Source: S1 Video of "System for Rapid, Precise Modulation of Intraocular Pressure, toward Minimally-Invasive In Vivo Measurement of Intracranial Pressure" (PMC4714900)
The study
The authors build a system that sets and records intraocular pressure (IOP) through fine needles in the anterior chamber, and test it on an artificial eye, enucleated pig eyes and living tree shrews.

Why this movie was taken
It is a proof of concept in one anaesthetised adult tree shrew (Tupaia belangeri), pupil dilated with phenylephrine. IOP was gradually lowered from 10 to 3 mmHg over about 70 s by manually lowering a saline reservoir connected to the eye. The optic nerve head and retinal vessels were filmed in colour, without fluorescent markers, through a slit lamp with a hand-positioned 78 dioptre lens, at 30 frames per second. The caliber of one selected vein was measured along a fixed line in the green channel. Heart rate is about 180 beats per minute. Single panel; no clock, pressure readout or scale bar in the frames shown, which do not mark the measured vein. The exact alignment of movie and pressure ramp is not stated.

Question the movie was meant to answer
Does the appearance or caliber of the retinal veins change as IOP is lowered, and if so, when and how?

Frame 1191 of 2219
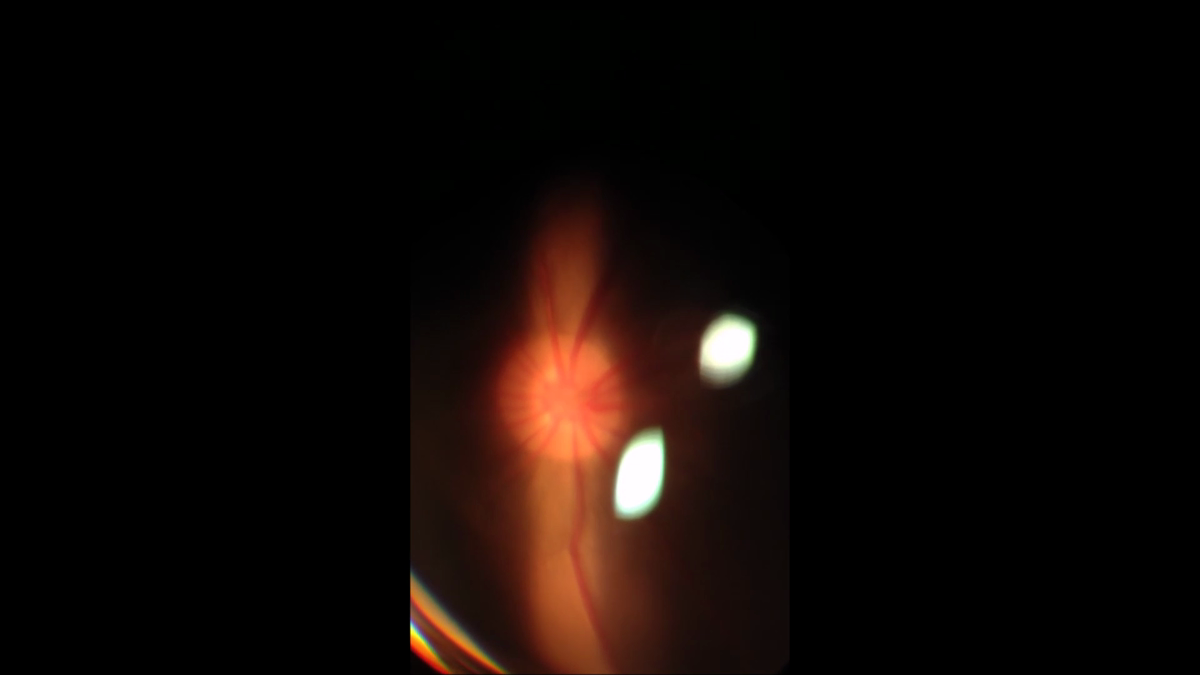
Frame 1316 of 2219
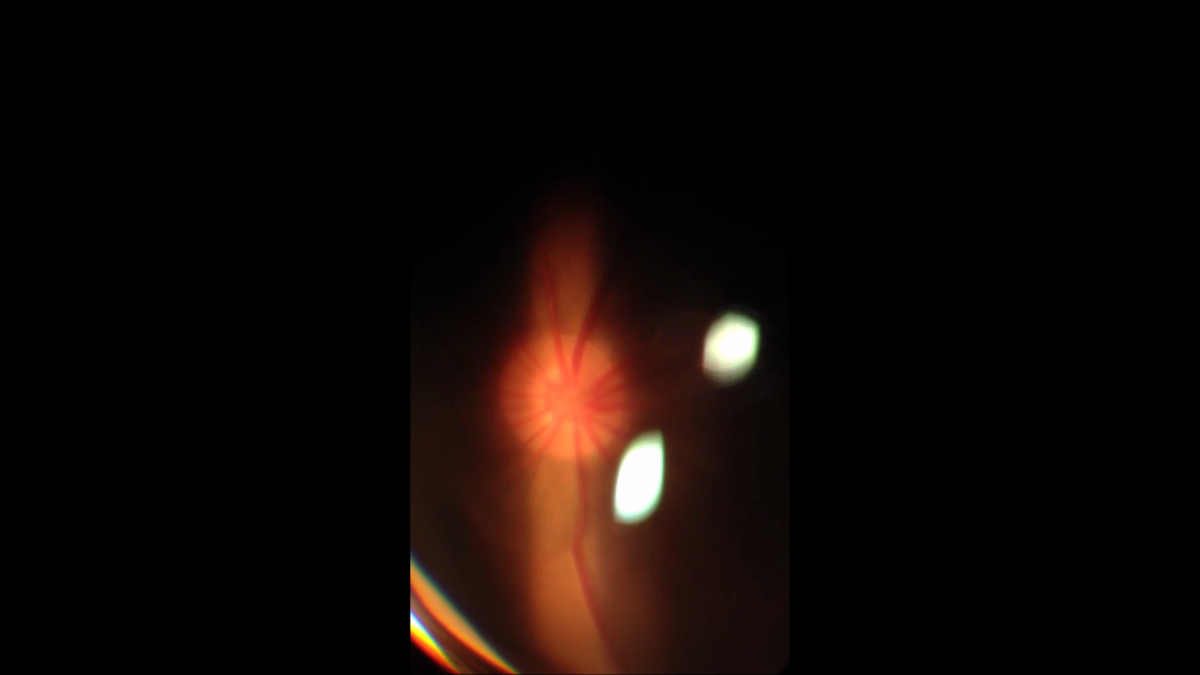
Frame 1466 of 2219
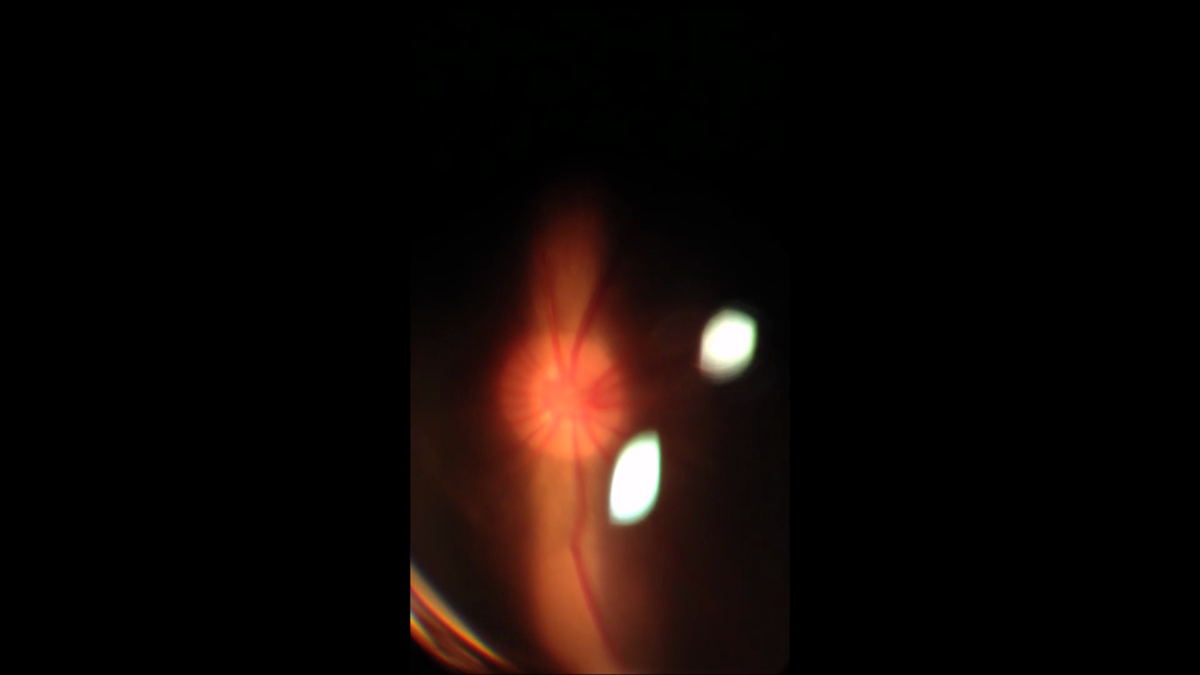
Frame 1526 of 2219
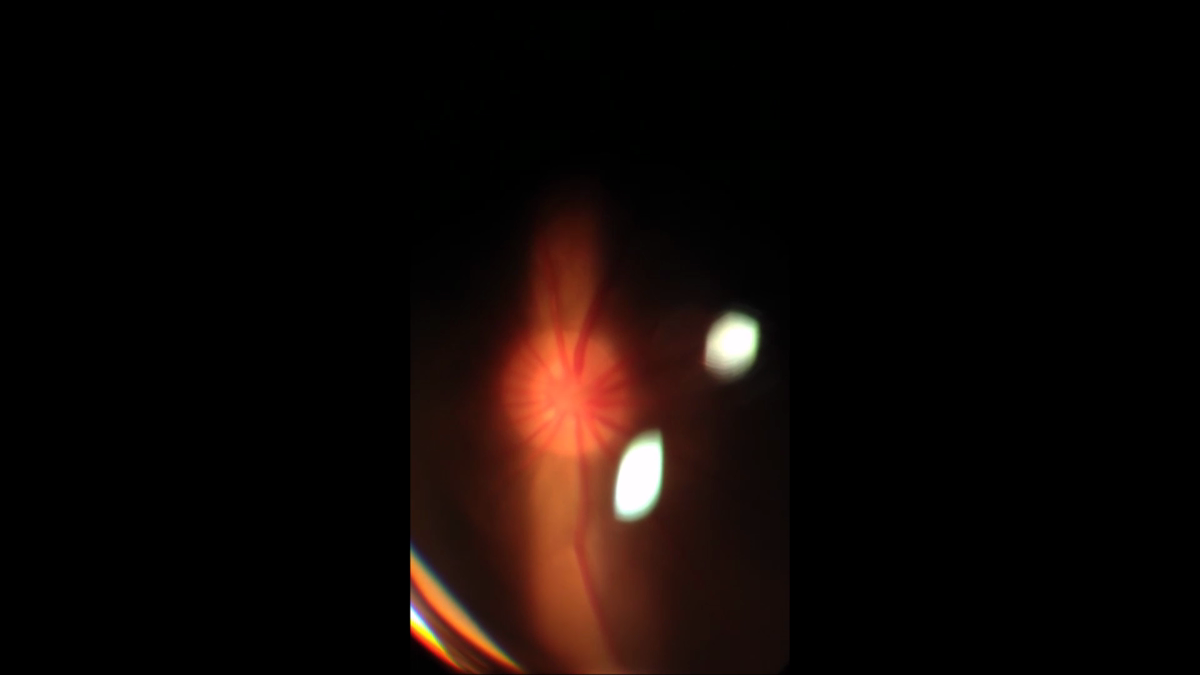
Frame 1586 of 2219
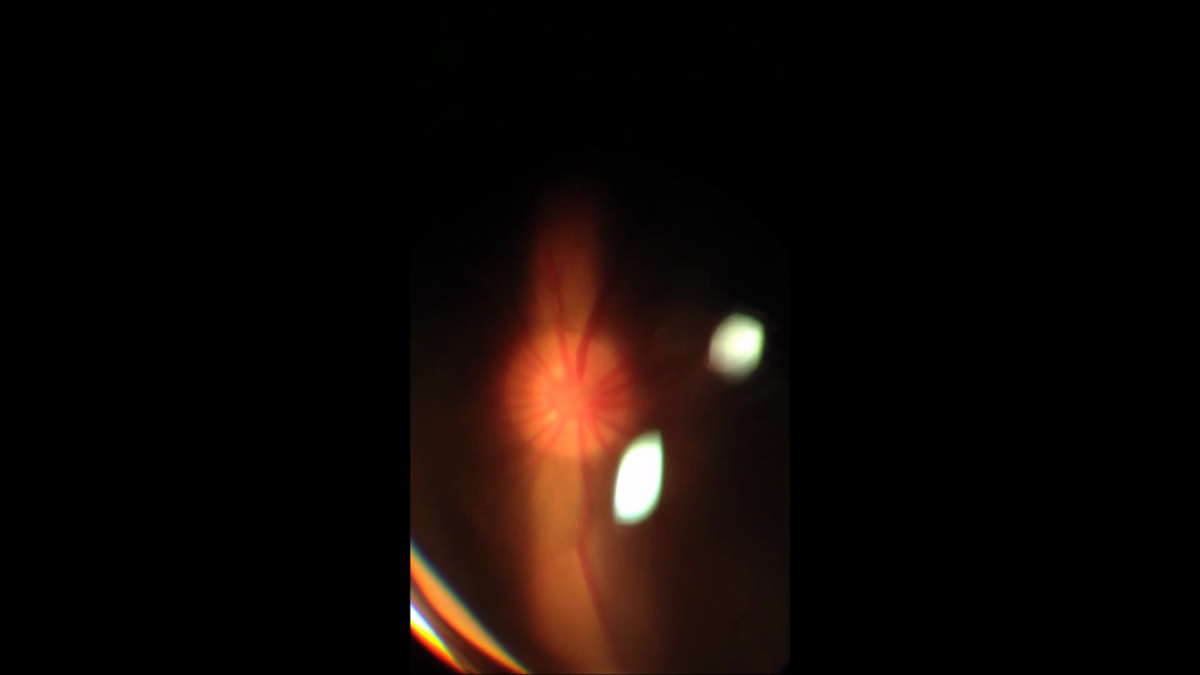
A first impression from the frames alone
Vein exit opens, partly closes and reopens, with slow closing and abrupt refilling. Seen: the exit is dark and broad near frame 1361, slim by about 1465, and broad again by about 1485. Narrowing takes 3 to 4 s (about ten heartbeats), while refilling takes about 0.7 s (about two beats). A steady fall in IOP predicts one-way opening. Known: collapsible veins change area steeply when the pressure across the wall is near zero. Inference: the exit is at such a threshold, and small drifts in venous, downstream or hand-set pressure move it between folded and open. The fundus also shifts during the refill, so a breath or body movement could have raised venous or intracranial pressure and moved the eye together. Slow closing with fast opening might also mean different opening and closing pressures (hysteresis).

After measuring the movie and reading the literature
Eye vein briefly re-closes as pressure wobbles
While the pressure in one tree shrew's eye was being lowered, the vein leaving the optic disc opened, partly closed for about 3 seconds and quickly refilled; the paper's own graph plots this dip alongside an unsteady eye pressure, but what caused it is not settled.

The test the causal claim most needs did not support it. A lag correlation between the vein trace and the eye pressure read from Fig 6A was no stronger than chance (best r -0.25, p 0.62). The published numerical traces, which could settle timing, are not available here. The cause therefore remains inferred.

The observation itself is real: one large event, in one vein of one animal. After registration to the disc, the upper vein is faint for about 36 s, opens at frames 1289-1333, loses about half its absorbance by frame 1461 and refills by about 1493. Closing takes 3.1 s and refilling 0.67 s, close to the first reader's estimates. Width changes by less than a pixel on closing; the vessel pales and its dark end retreats, as expected of a flattening blood column. Neighbouring vessels lose 10-14% in the same frames, and sharpness and disc brightness shift too. Still, dividing by any of nine other segments leaves a 24-49% fall and a recovery. The same vein beyond the disc instead darkens; whether this is damming of blood or its uneven background is untested. The claim that several rim vessels follow rests on one faint vessel.

The puzzle assumed a steady pressure fall. Fig 6A shows IOP rising from about 6.3 to 7.1 mmHg and then dropping to 5.7 around this time, within the 7-5 mmHg opening range, while plotted caliber goes 0.69, 0.51, 0.87. A rise and step fall of this kind was the first reader's own refuting condition. It is met in shape but not in timing: without a shift of about 2 s the vein is narrowest when IOP is lowest. Of three near-threshold pressure bumps, two are followed by a vein dip and one is not.

The rivals stay open. Intracranial pressure swings by about 1 mmHg with breathing in another animal, as large as the bump. The eye moved during the refill, but five other disc shifts did not double the signal. Hysteresis cannot be tested without a reverse ramp.

I therefore put pressure-driven re-closing near 50%, venous or intracranial pressure at 25%, hysteresis or delay at 15% and mainly artefact at 10%. Retinal vein collapse under raised IOP is established, and the source already plots this dip without discussing it. What is left as new is a description of its size and unequal speeds, in a single event. The low interest score reflects that.

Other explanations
1. Venous or intracranial pressure change with a breath or body movement, about 25%. For: movement accompanies the refill; in another animal ICP swings by roughly 1 mmHg every 3 s or so (Fig 7), as large as the IOP bump. Against: regular breathing would recur, and there is 1 dip of this size. Of the 5 other disc shifts over 4 px, none doubled the exit signal, including the largest (16 px, 0.60 to 0.62); only the one at 1469-1501 did, though the vein was still nearly closed during three of those five. Closing began about 3 s before the refill movement.

2. Hysteresis of the wall, or a delayed response, about 15%. For: fast refill, slow closing, apparent 2 s lag. Against: one event, uncertain clock, no reverse ramp. The up-and-down ramp test cannot be run here.

3. Focus, veiling glare or registration as the main cause, about 10%. For: controls fall 10-14%, sharpness falls about 12%, and motion, sharpness and level fit 71% of the variance; the paper blames some noise on motion. Against: the fall survives division by each of 9 segments (24-49%).

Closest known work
PMC4714900 (opened): nearest; same vein and same event plotted with IOP. Left as new: only a description of the dip, its control-normalised size and its unequal closing and refill times.
PMC8558235 (opened at passages): review; raised IOP narrows and collapses retinal veins, and pulsation is partial collapse from transmural pressure swings. Same mechanism, heartbeat scale.
PMC8913447 (opened at passages): IOP is raised until the central retinal vein pulsates, taken as venous pressure, in people. Same threshold logic, no seconds-long re-closing in the passages read.
PMC11377452 (opened at passages): retinal venous pressure rises with airway pressure in people, which supports the breathing rival in principle.
PMC10278619, PMC4732770 (abstracts only): cardiac timing of vein collapse; IOP and venous pulsation pressure.
Searches on hysteresis or opening/closing pressure showed no retinal-vein report in titles or abstracts; a limited search.

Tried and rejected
Focus/veil as sole cause: disfavoured by 9 of 9 alternative normalisers, though not excluded as a contributor. Motion alone: fits 15% of variance. Heartbeat aliasing: unlikely at 7.5 samples per s for a dip lasting seconds, and the authors' every-frame trace shows the dip. Fixed-line unregistered FWHM: follows the plotted caliber less well than registered exit width, lag 0.4-0.6 s at 42-53 s. IOP-vein lag correlation: r -0.45 at about +2 s from the plotted caliber and -0.69 at about -3 s; -0.25, p 0.62 from the movie trace; not decisive. My first-draft remark that the frame 1565-1577 dip is mainly artefact is narrowed: it survives normalisation with prominence 0.51. Figure values were read by hand, and IOP only from about 33 to 54 s.

